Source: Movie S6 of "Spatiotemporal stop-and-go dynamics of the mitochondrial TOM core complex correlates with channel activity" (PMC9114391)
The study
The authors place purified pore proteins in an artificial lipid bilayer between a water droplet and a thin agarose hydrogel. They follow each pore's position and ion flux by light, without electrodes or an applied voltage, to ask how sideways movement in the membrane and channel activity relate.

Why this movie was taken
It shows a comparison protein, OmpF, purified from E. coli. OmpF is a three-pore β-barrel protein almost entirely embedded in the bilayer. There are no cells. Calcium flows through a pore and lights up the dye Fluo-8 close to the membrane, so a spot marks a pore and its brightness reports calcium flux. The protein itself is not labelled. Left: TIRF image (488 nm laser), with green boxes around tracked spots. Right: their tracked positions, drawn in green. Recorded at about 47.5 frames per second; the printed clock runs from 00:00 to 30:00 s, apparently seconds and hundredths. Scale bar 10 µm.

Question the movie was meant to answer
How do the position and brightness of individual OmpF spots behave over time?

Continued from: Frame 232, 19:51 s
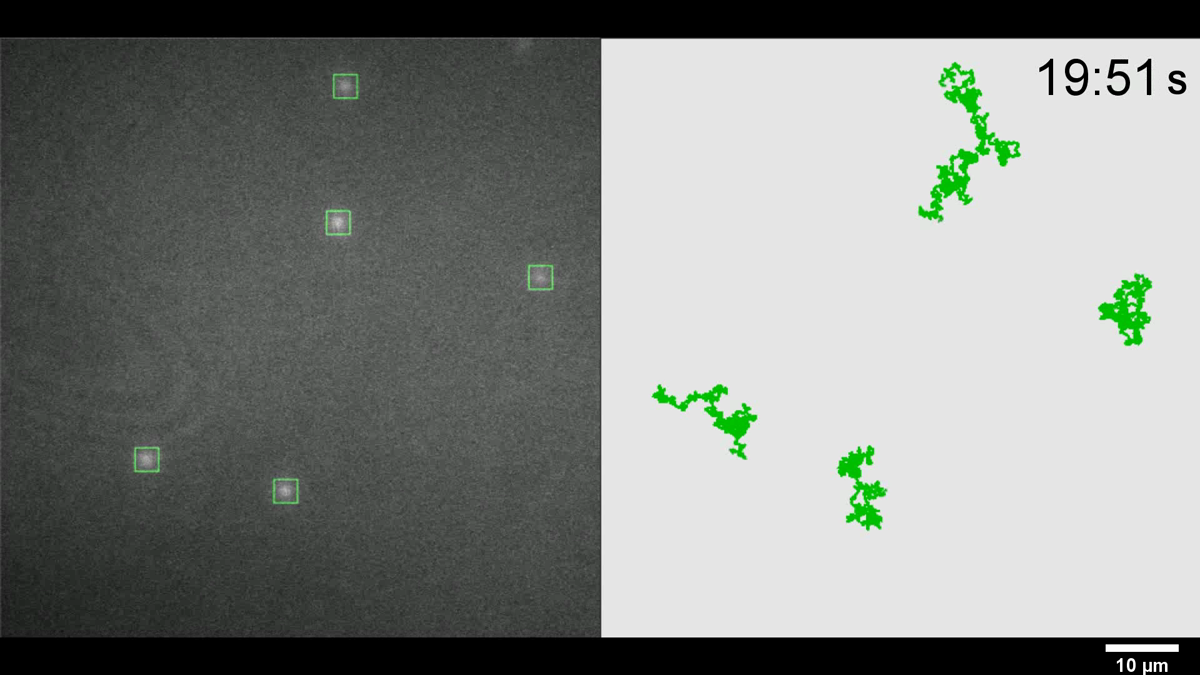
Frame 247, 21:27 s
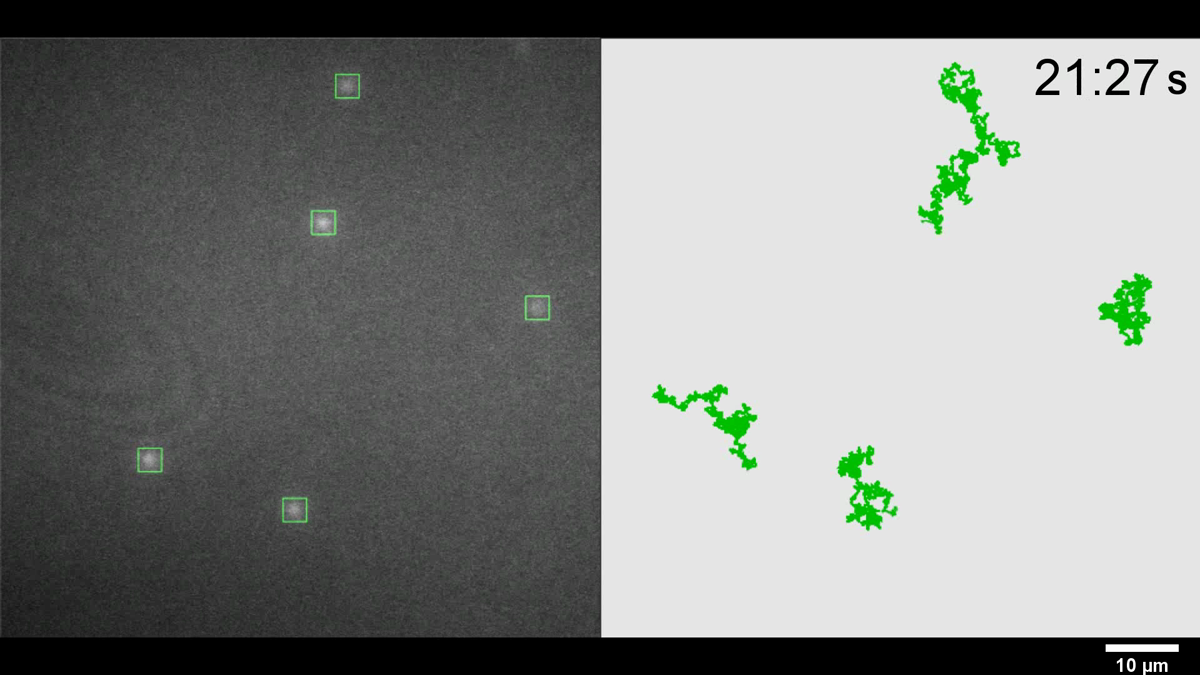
The OmpF trimers keep wandering independently, all still passing calcium, and local lingering again does not mean capture. The upper trimer nets only about 0.3 µm and the left-hand one about 0.4 µm, but the left-hand trimer moves about 1 µm outward and returns. The right-hand trimer recrosses its old territory by some 4 µm in several uneven steps, while the lowest loops back about 2.9 µm toward an earlier patch. The former neighbour makes a short detour and nets about 2 µm, leaving the pair near 19 µm apart. Together they give about 1 µm²/s over 1.6 s.

No Fluo-8 plume shows a lasting step. The left-hand plume holds level after its earlier weakening, giving no hint of channel loss. The right-hand plume is the faintest, although its background is brighter than around the left-hand pore. Fewer conducting channels are possible, but this plume has been up to half as bright again at other places along its own track, and its strength has risen and fallen with position. A local change in the TIRF field, perhaps from a slight membrane tilt, is therefore the simpler explanation.

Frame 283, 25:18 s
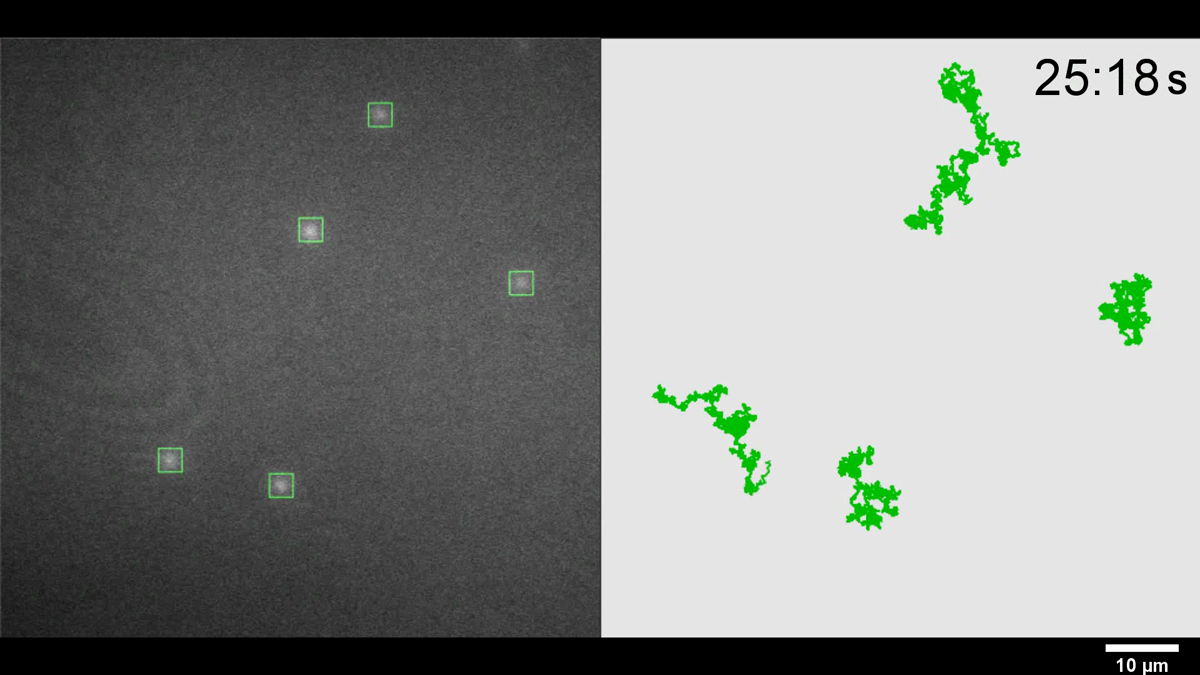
The left-hand OmpF trimer pauses between two quick moves while still passing calcium, again without sign of capture. It travels nearly 4 µm toward the lower margin between about 22.7 and 23.4 s and jitters there until about 24.7 s. It then moves some 4.7 µm back and inward within about 0.6 s. That final run is long beside the 1.6 µm expected of any one walk, but five random walks followed for this long produce a run of such size fairly often, so it needs no lipid flow. The other trimers move in different directions, so whole-membrane drift is unlikely.

The upper trimer lingers, then heads inward along its old branch, netting 6 µm. The lowest and right-hand trimers each net about 4 µm, mostly within territory already visited, so neither is advancing in a set direction. Together the tracks give about 1 µm²/s, with no sign of slowing over time.

The left-hand Fluo-8 plume weakens by about a sixth on the way to the darker margin, holds through the pause and recovers slightly on the way back. No plume shows an abrupt lasting drop, so flux still appears independent of mobility.

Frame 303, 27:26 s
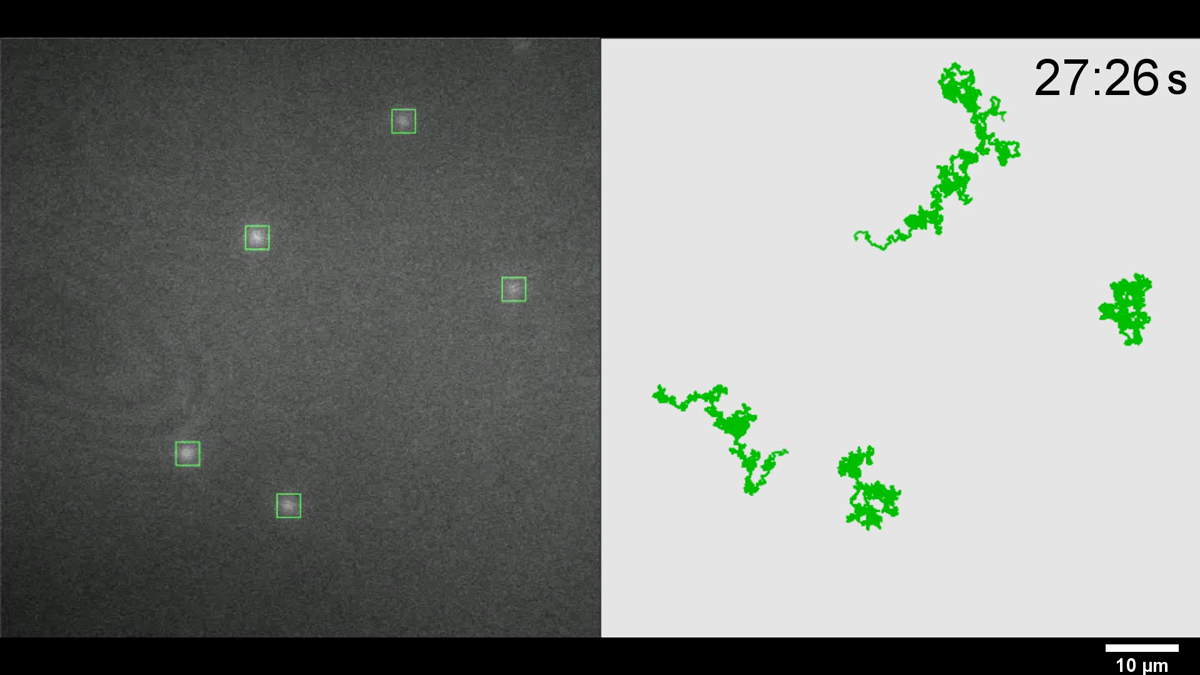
One OmpF trimer, the former neighbour, wanders far while staying open. It moves about 7.5 µm away from its old partner in roughly 2.1 s through a string of same-direction steps, with some turns, leaving the pair 26 µm apart. About 3 µm would be typical for any one such interval, but five random walks at this diffusion rate, watched for half a minute, usually contain a run this long, so chance suffices and lipid flow need not be invoked. The left-hand and upper trimers shift roughly the opposite way, arguing against whole-membrane drift.

Its Fluo-8 plume remains the strongest throughout, so a long excursion neither shuts nor visibly alters the pore. The left-hand trimer lingers until about 26.4 s, then moves some 3.5 µm back inward. Its plume looks slightly stronger afterwards, favouring position-dependent illumination over permanent channel loss. The lowest trimer moves nearly 3 µm early, then jitters within about 1 µm, still conducting; the right-hand one loops within old territory.

The five tracks give about 2 µm²/s, but only 0.8 without the long runner, so the membrane has probably not become more fluid.

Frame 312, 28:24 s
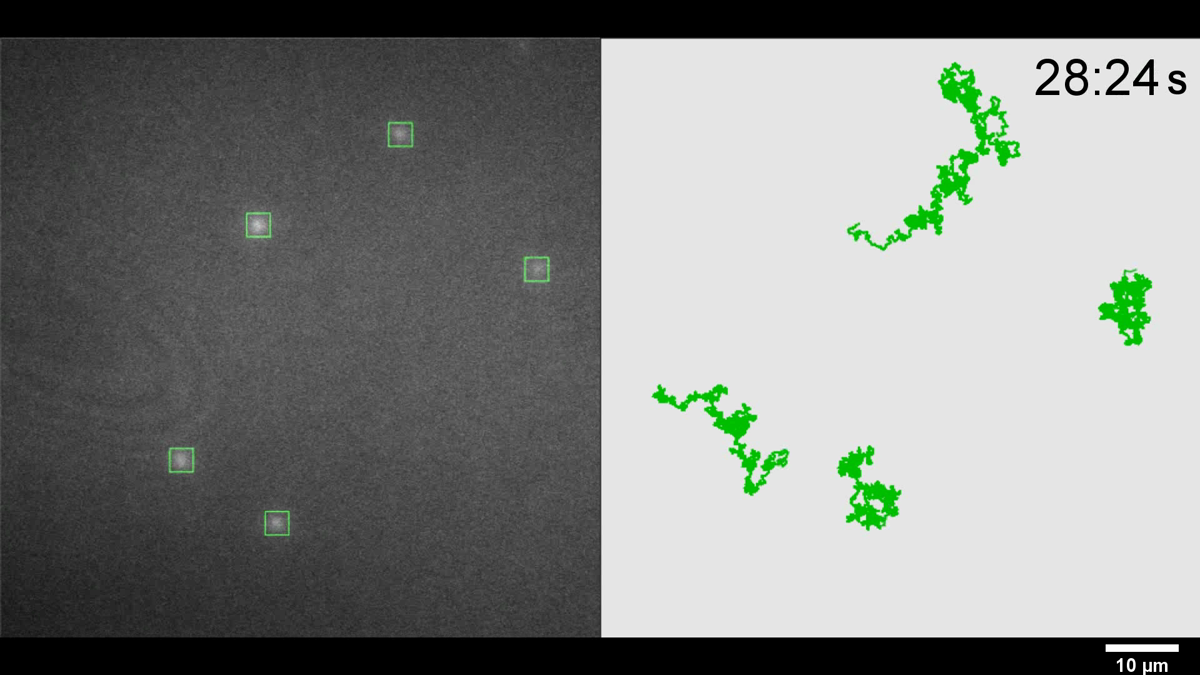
The long-running OmpF trimer, the former neighbour, now stops advancing but still passes calcium. It drifts slightly outward, turns back at about 27.9 s and nets only 1.7 µm. That makes the earlier excursion look more like a chance run than persistent local lipid flow, although a brief flow remains possible. The upper trimer nets about 1.9 µm inward, so the pair closes from about 26 to 23 µm, too little and too distant to suggest attraction.

The right-hand trimer travels farthest, about 4.1 µm outward in uneven steps, mostly along old territory. The lowest moves 2.8 µm back toward the lower margin, while the left-hand one nets only 1.3 µm. The five tracks give about 1.7 µm²/s over roughly 0.97 s, or 1.0 without the right-hand trimer.

The turning pore's Fluo-8 plume stays strongest, and the right-hand plume remains faint but present. None shows a lasting step, so flux again appears unrelated to mobility; no trimer has clearly been arrested.

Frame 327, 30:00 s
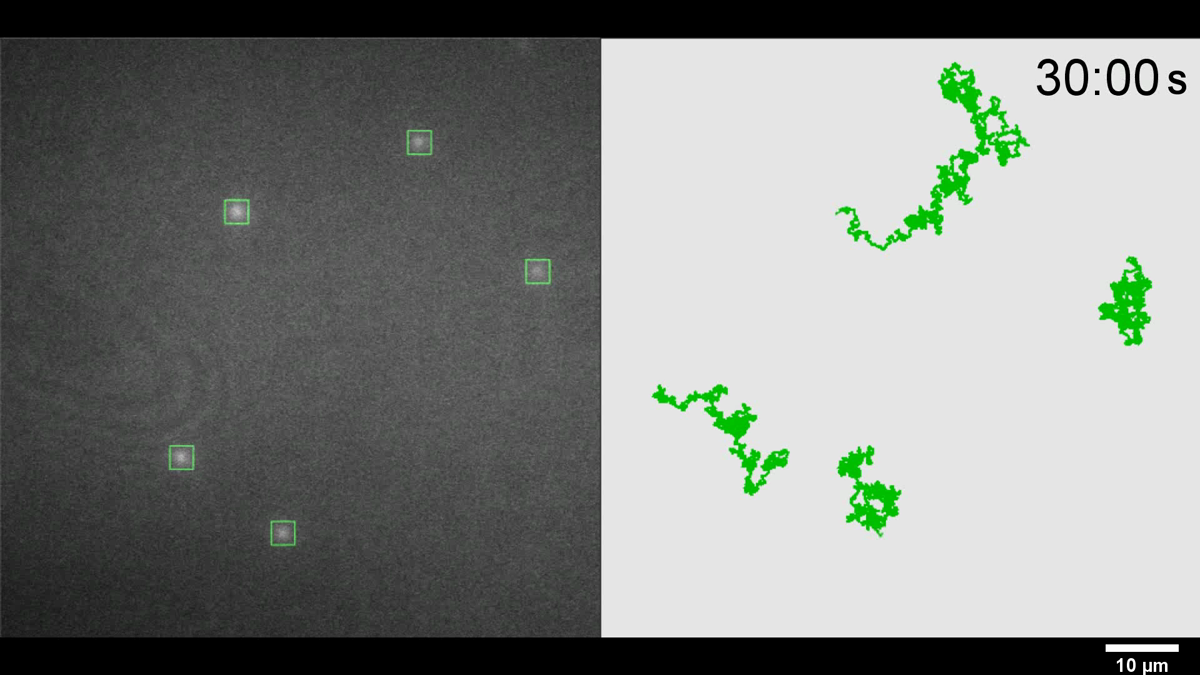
The five OmpF trimers finish the 30 s still diffusing and still passing calcium. The upper one makes a quick move of about 2.2 µm in the first 0.3 s and then lingers, while its former neighbour zigzags about 3.5 µm farther away, so the pair widens again from 23 to 27 µm. The right-hand trimer goes about 1.4 µm toward the upper margin, then swings back roughly 2 µm; the left-hand one leaves and returns by about 1 µm. The lowest stays local, then slips past its old territory late on. Together they give about 0.7 µm²/s, so nothing has slowed.

All five Fluo-8 plumes persist through runs and pauses without a lasting step. This fits a stably open porin whose flux is independent of mobility, probably because so little of it projects toward the hydrogel to be caught; Tom22, by contrast, gives TOM-CC soluble domains outside the bilayer. As no tracked OmpF clearly stopped, flux in an arrested pore remains untested.

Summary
OmpF is a trimer of water-filled β-barrels that, in other work, stays mostly open unless a high voltage closes it [PMC6386941]. Calcium probably runs down its gradient through each pore and binds Fluo-8, making a local plume that travels with the trimer. Five trimers wander sideways through the fluid lipid in this movie, and all five plumes persist from 00:00 to 30:00. Upper trimer and neighbour approach to about 3 µm by 03:57, stay close until about 6.9 s, then separate, reaching about 27 µm apart at the end. Upper and left-hand trimers linger between 09:17 and 12:48, and later both move away. The neighbour makes a long 7.5 µm move between 25:18 and 27:26, a length that five random walks of this duration usually produce. Over the whole movie net displacements range from about 3 to 19 µm; averaged over all steps, diffusion is about 1.0 to 1.1 µm²/s. The trimers show no progressive slowing, lasting partnership or lasting arrest. Their shallow profile probably gives the hydrogel little to catch.

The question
OmpF trimers change position as random walkers, while their plumes flicker and vary by up to about a third with place in the field, alongside a dimming of the whole field by roughly a tenth. No plume loses more than about 18% within half a second, less than the third expected if one of three channels shut. In the companion TOM-CC movie S1, by contrast, a spot falls to about half and then to near background while it stays in place. OmpF plumes persist during travel (03:57, 27:26), lingering (12:48) and resumed motion (16:39, 19:51), and brightness does not follow speed. The movie answers the question clearly for mobile OmpF, but only partly for the wider link between movement and channel activity. No tracked trimer stopped for longer than free walks do, TOM-CC is absent, and the frames here are about 0.11 s apart, so briefer closures could be missed.

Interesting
First, an untracked faint glow at the upper edge stays put to within about 0.1 µm from 00:00 to 30:00, with steady strength and nearly the width of a plume. It could be a stuck open OmpF, which would supply the missing arrested case, or merely a fixed defect. Confidence in its immobility is high, in its identity low. Recentre the field and remove calcium, then image a protein-free membrane.

Second, plumes differ in brightness, the right-hand one being faintest, although its background is bright. It faded by about a quarter as the trimer moved outward in the first 2 s, recovered on an inward trip near 11 s and faded again. Place in the field alone accounts for nearly all differences among the five, so unequal numbers of conducting channels need not be assumed; confidence is moderate, because the trimers mostly keep to separate territories. Map the illumination with a uniform dye layer, or let many trimers cross the same spot.

Third, the upper trimer and neighbour spend about 3 s within 4.5 µm, swinging around each other without merging or dimming. Chance is likelier than attraction, since about one encounter in five would last as long at this diffusion rate; confidence is moderate. Collect many encounters and compare their durations with simulated random walks.

